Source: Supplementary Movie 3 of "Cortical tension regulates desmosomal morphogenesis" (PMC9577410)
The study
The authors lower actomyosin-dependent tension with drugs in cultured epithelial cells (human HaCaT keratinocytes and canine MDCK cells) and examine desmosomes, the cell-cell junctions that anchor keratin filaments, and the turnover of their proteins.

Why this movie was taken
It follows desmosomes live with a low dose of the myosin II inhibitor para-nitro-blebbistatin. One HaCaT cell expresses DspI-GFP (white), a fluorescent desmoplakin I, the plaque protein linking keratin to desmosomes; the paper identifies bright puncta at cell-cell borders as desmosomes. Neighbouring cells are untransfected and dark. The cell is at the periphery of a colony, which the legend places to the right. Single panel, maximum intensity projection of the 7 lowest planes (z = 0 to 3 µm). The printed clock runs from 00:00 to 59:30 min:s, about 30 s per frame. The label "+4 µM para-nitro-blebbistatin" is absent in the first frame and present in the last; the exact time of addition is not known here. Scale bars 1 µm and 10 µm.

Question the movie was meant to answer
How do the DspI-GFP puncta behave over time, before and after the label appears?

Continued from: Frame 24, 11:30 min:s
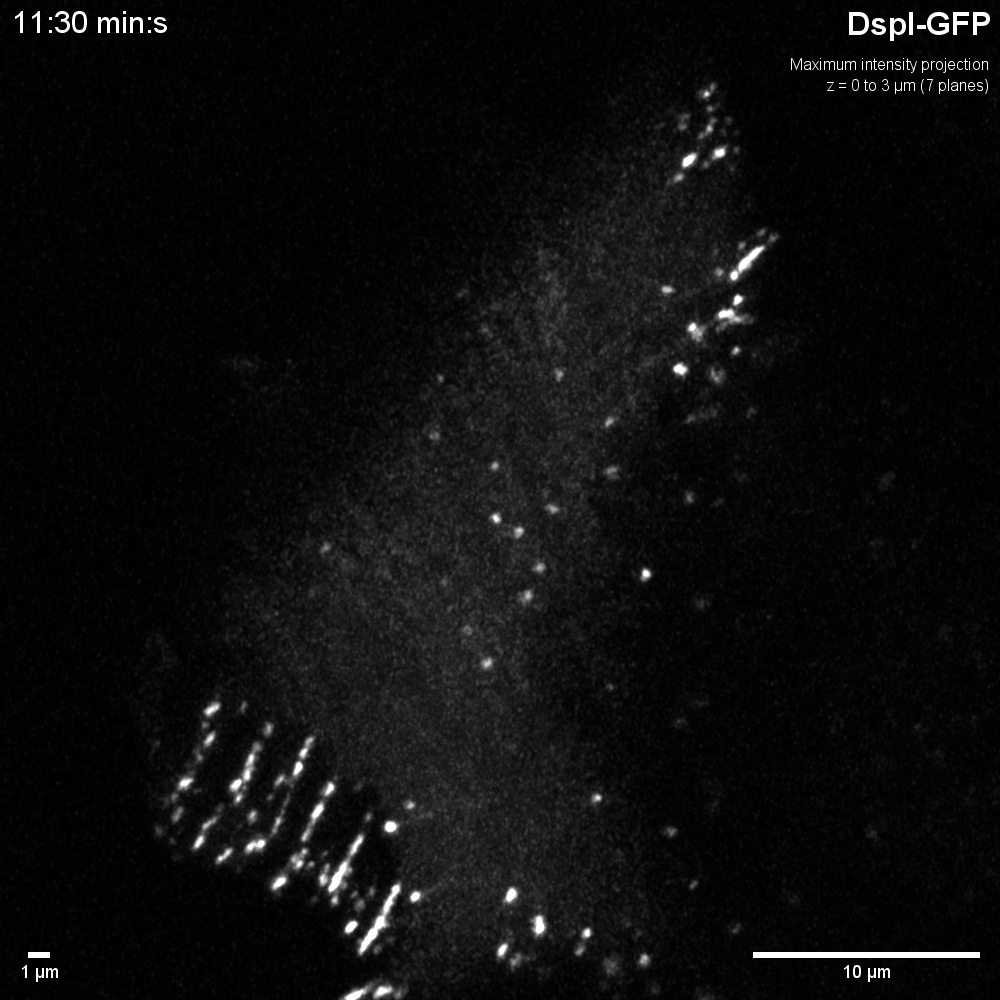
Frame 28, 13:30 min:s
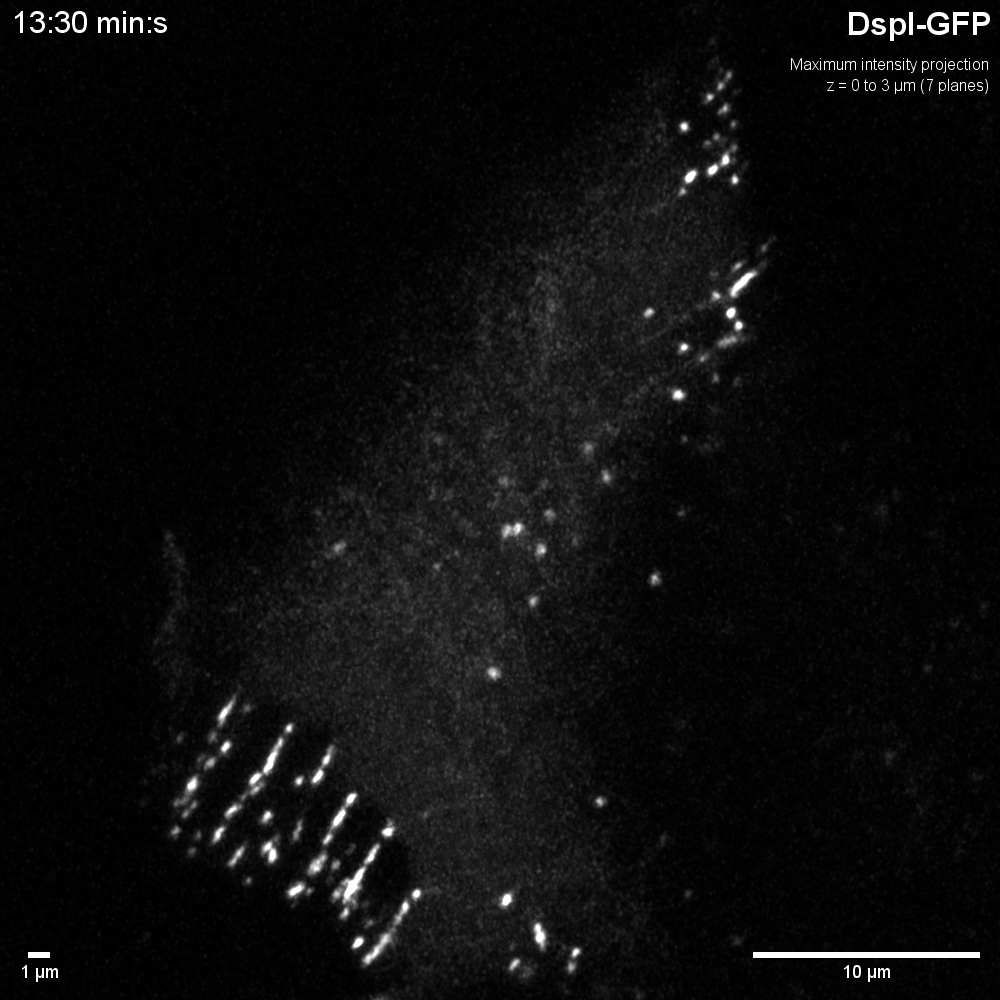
The cell keeps compacting without the drug label: desmosomes below the upper tip descend about 1 to 1.5 µm, and the lower-left rows sweep about 0.7 to 1 µm toward the cell body. Two bright puncta beside that body barely move, so the advancing rows meet them and become continuous with them at their inner ends. Desmosomes therefore appear to gather where moving and more firmly held ones converge, though contact is not yet proof of fusion.

At the upper tip, several dim DspI-GFP puncta brighten strongly within these two minutes and draw out into short diagonal rows, while the older plaques below them dim. The cell is evidently clustering desmoplakin at this young contact even as the mid colony-side border stays almost bare.

The lower-left rows also remodel unequally. One lengthens into a nearly unbroken line, while the central streak I thought might be joining thins in its middle and breaks into separate pieces. That streak was not a stable fusion.

Faint straight threads run from the upper desmosomes into the cytoplasm, probably desmoplakin along taut keratin bundles, although membrane folds are possible. The veil beside the lower-left contacts brightens and extends along the free edge, supporting a ruffle.

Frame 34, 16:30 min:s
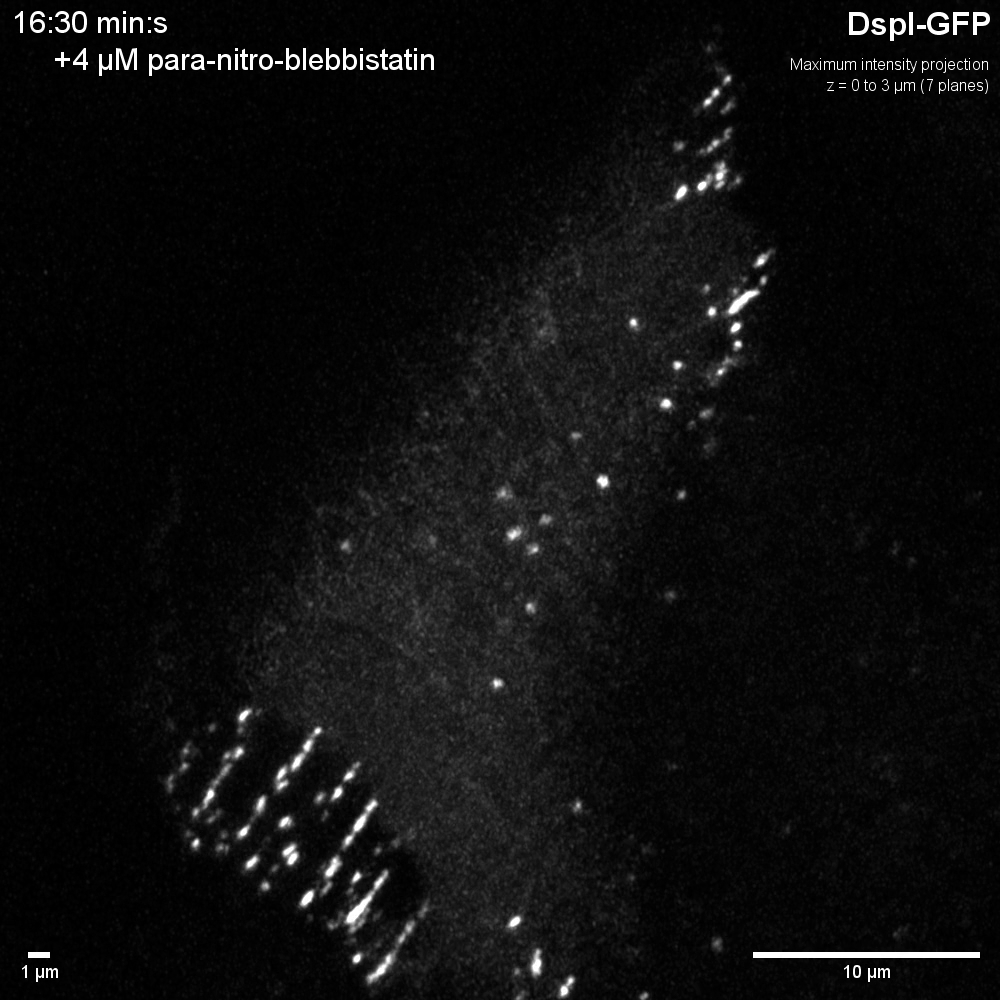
The drug label first appears at 15:00, but the cell shows no clear release of tension in the next 90 s. From 15:30 the untransfected neighbours grow hazier in each frame, by about 40% by 16:30, while the cell-free area does not change. They make no DspI-GFP, so this is probably fluorescence of the drug itself entering cells, and myosin II block may still be building up. At 15:00 itself the upper-arc and lower plaques dim or vanish, then return in place by 15:30, which points to a brief focus shift during drug addition rather than disassembly and rebuilding.

Across the interval, compaction continues: the lower-left rows move about 1 µm toward the cell body, staying parallel, and the upper plaques keep descending. Just outside these rows, faint new puncta sharpen into a loose line, so desmoplakin clustering at the margin continues past the label.

The two firmly held puncta that met the rows fade, one mostly after 15:30, leaving its row shorter, so that meeting was not durable fusion. They may be losing desmoplakin or leaving the slab. The free-edge ruffle also fades, but similar fading occurred before the drug.

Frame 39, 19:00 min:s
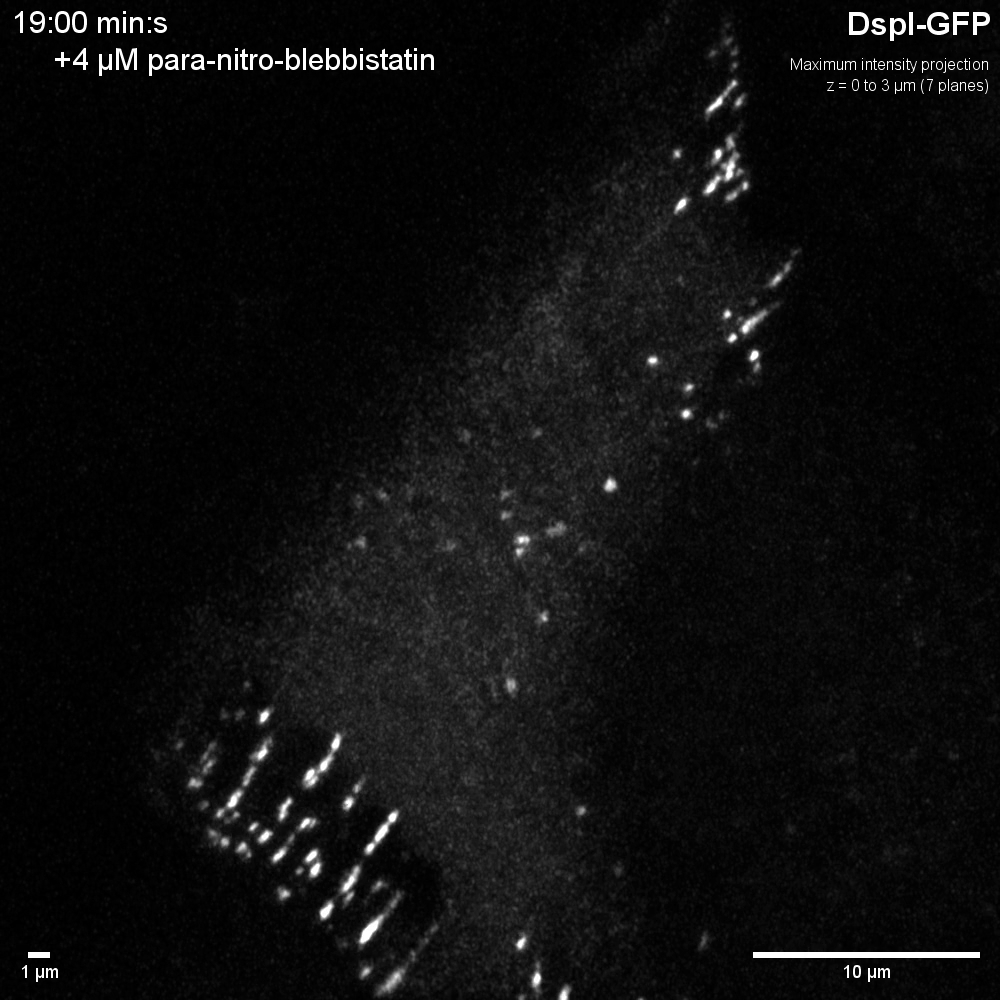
Four minutes after the drug label appeared, the cell is still adding desmoplakin puncta at its margin and still drawing its lower-left rows inward. Outside those rows, a dim group of DspI-GFP dots brightens into a second short column, and more dots sharpen along the lower margin: clustering evidently goes on while the drug is arriving. The neighbours' haze levels off after about 18:00, so uptake is probably close to complete.

The lower-left rows move about 1 µm toward the cell body, parallel and as fast as before the label; cytoplasmic dots share about half of that shift, so drift contributes. Desmosomes on the upper colony-side border keep descending about 1 µm and also creep outward by 0.5 to 0.9 µm, again partly shared. Partial myosin II block could let this border relax outward, but a similar reversal at 02:30 preceded the drug. The plaques there draw out into longer, thinner streaks pointing toward the colony, which suggests a neighbour's pull.

One nearly continuous lower-left row opens gaps, again a reversible alignment. Two cytoplasmic particles meet, brighten as one near 18:00, then resolve into two again. There is no sign of wholesale disassembly.

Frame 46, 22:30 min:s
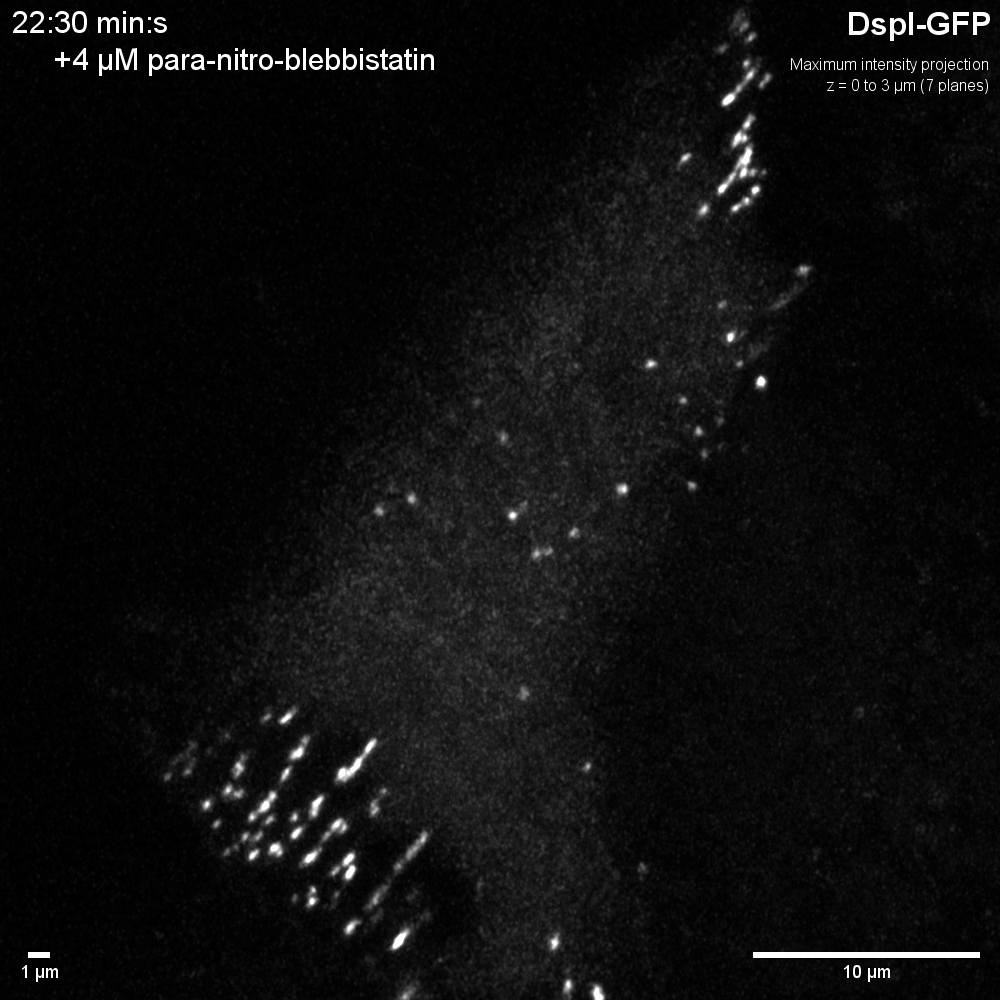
Seven and a half minutes after the drug label appeared, the cell is still under directed pull at its lower-left contacts, but the descent at its upper end stops. The lower-left rows sweep another 1 to 1.5 µm toward the cell body, straight and parallel, while cytoplasmic dots shift about half as far, so drift cannot explain it all. The upper desmosomes, which had been sinking at roughly 0.3 µm per minute, hardly descend after about 21:00. Myosin II block could have removed that pull, yet the plaques nearest the tip had already slowed before the label, so the timing does not prove it.

Individual desmosomes diverge. One lower-left row's inner segment becomes longer, thinner, dimmer and nearly continuous, as if its plaques were being drawn out along a line of tension. A rod just below shortens into a compact plaque with a faint tail. At the outer margin, the earlier new puncta brighten and another faint group appears beyond them.

On the upper colony-side border, the two DspI-GFP streaks fade progressively from about 20:00 while a pair just below becomes one round, bright punctum. Selective desmoplakin loss is plausible, though local lifting from the slab remains possible.

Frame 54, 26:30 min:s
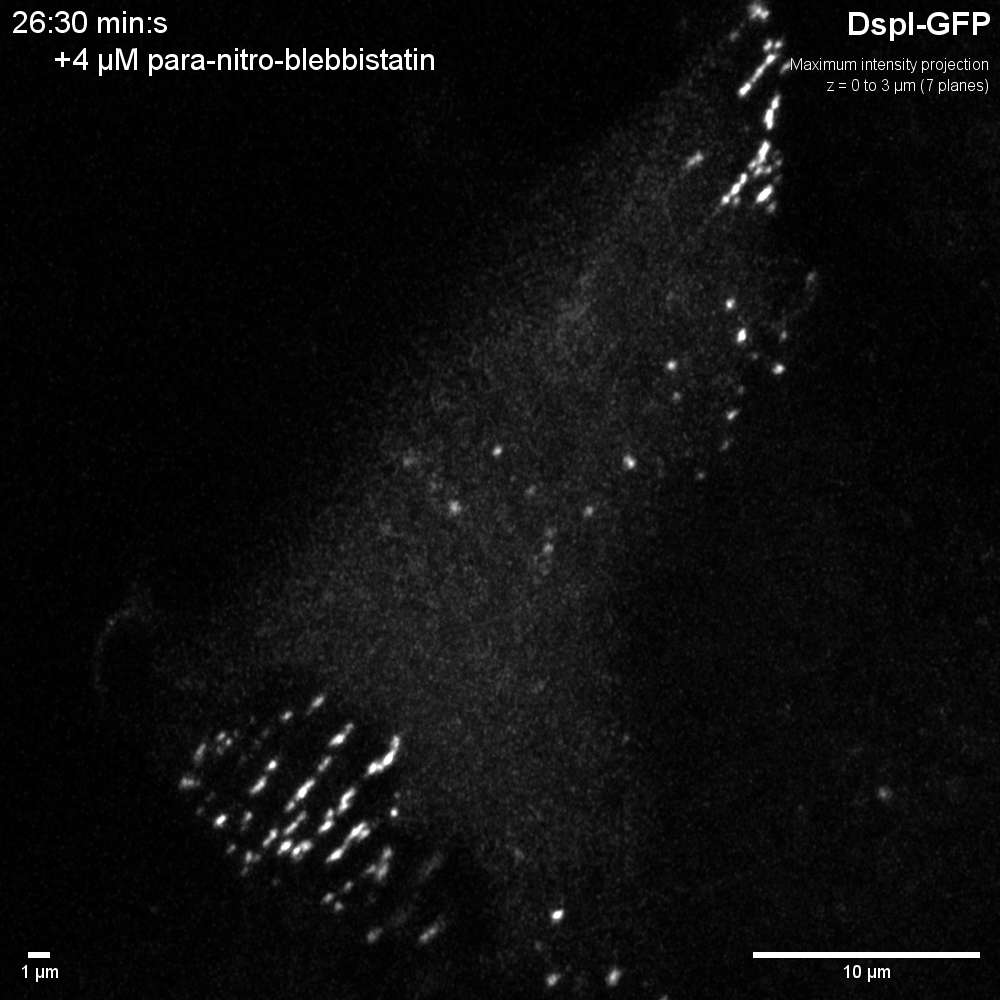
Eleven and a half minutes after the drug label appeared, the cell still shifts its lower-left desmosomes inward, gaining new ones at the outer side while losing the innermost from view. Most DspI-GFP rows travel another 1 to 1.6 µm toward the cell body and stay parallel, while a bright lower-border punctum instead moves about 1.3 µm toward the upper end, so directed pull or flow evidently persists.

At the outer margin, the faint group seen earlier sharpens into separate bright dots that begin to line up in an arc. Desmoplakin clustering at young contacts therefore continues with the inhibitor present.

On the inner side, the long, drawn-out streak dims steadily to a trace, and the compact rod below it follows later. Their neighbours stay bright, so local desmoplakin loss is plausible, although this edge may be lifting out of the slab. The thinned streak was therefore not a lasting elongated desmosome. Nearby, one plaque's inner end bends, suggesting uneven pulling along its length.

At the upper end, which barely moves, a short row condenses into one bright plaque. A faint curved ruffle appears beyond the lower-left contacts by 26:00, showing that protrusion still occurs, as before the drug.

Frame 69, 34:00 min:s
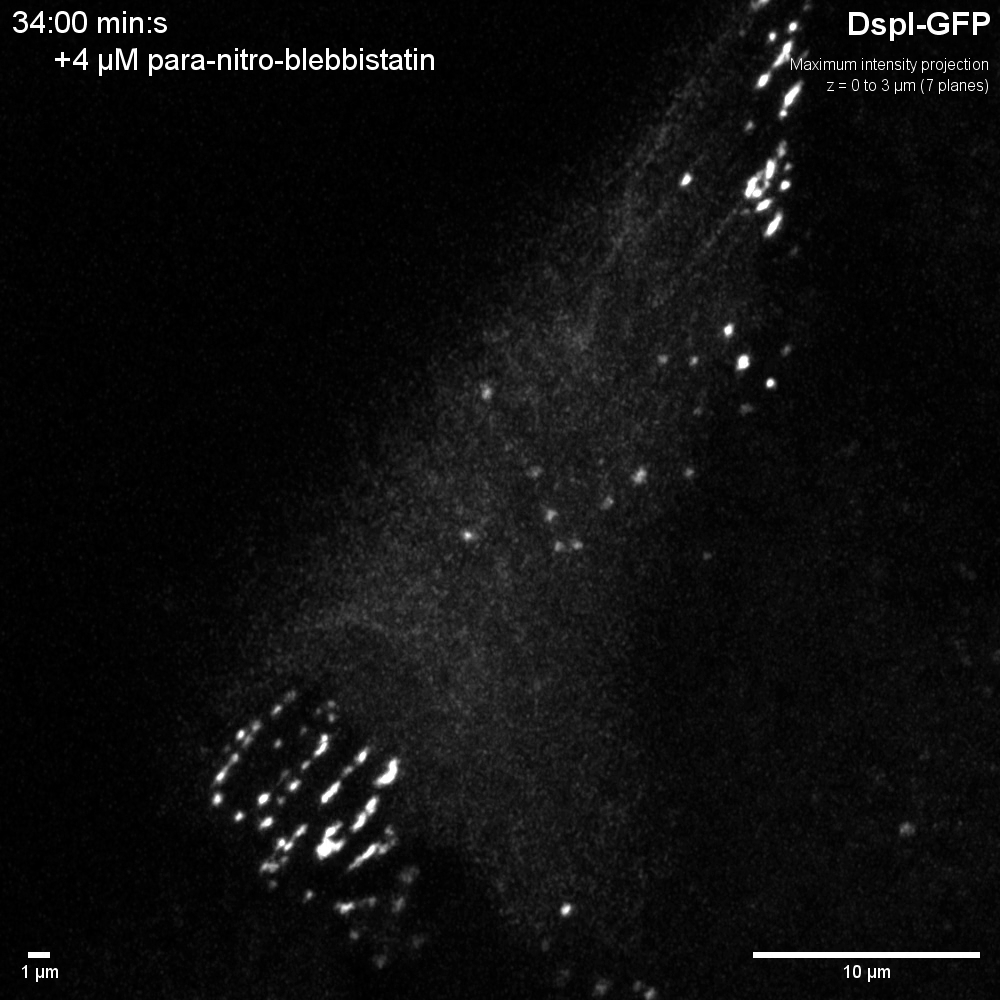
Nineteen minutes after the drug label appeared, the cell is packing its remaining desmosomes closer together rather than dispersing them. The lower-left group narrows by about 1.4 µm: its outer tip moves toward the cell body while the innermost bright plaque stops advancing inward. Residual contraction or myosin-independent flow could drive this. Drift contributes, but one cytoplasmic particle climbs about 2.6 µm toward the upper end while a nearby dot moves the opposite way.

Within the group, two neighbouring parallel rods converge, touch at their outer ends by about 30:30 to form a V, and then close into a bright, still notched clump by 34:00. This is a fusion candidate, though earlier joinings came apart. The innermost plaque thickens and shortens, and the newer outer dots brighten and align into a nearly continuous arc, so young puncta mature into rows under the drug.

At the upper end, the diagonal row shortens into a compact cluster. Faint threads extend from there into the cytoplasm, probably along keratin bundles still held straight, although drug fluorescence now adds to the haze. Several dim colony-side puncta fade, and free-edge ruffling comes and goes, so loss is local and protrusion continues.

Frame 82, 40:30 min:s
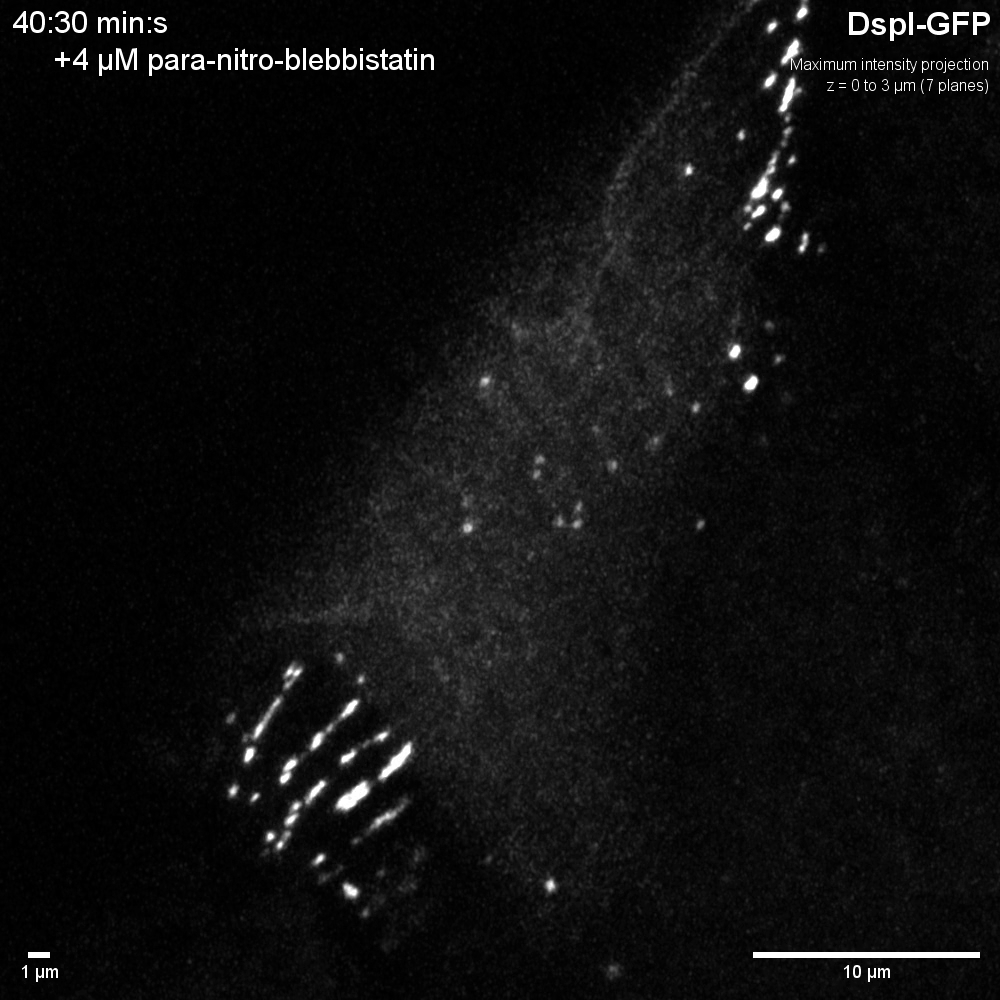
Twenty-five minutes after the drug label appeared, the cell is joining its desmosomes into fewer, longer and straighter assemblies. The lower-left group moves up to about 2.3 µm toward the cell body and upper end, while two bright mid colony-side plaques descend about 1 µm. Drift alone cannot explain this convergence; residual contraction, actin flow or pulling neighbours might.

The innermost plaque meets the row behind it end to end by 37:00 and stays joined as one long streak. The clump from the earlier merger keeps a notch until about 39:30, then becomes a smooth, thick rod, strengthening the case for fusion. The outer arc straightens into a nearly continuous line, so these contacts still look aligned by tension under partial myosin inhibition.

Of three mid-border plaques, the lower two converge and appear as one by 38:30. Small DspI-GFP puncta emerge colony-side of the upper cluster, either newly assembled or entering the slab. A sharper curved ridge forms along the upper free edge, probably a membrane fold or ruffle.

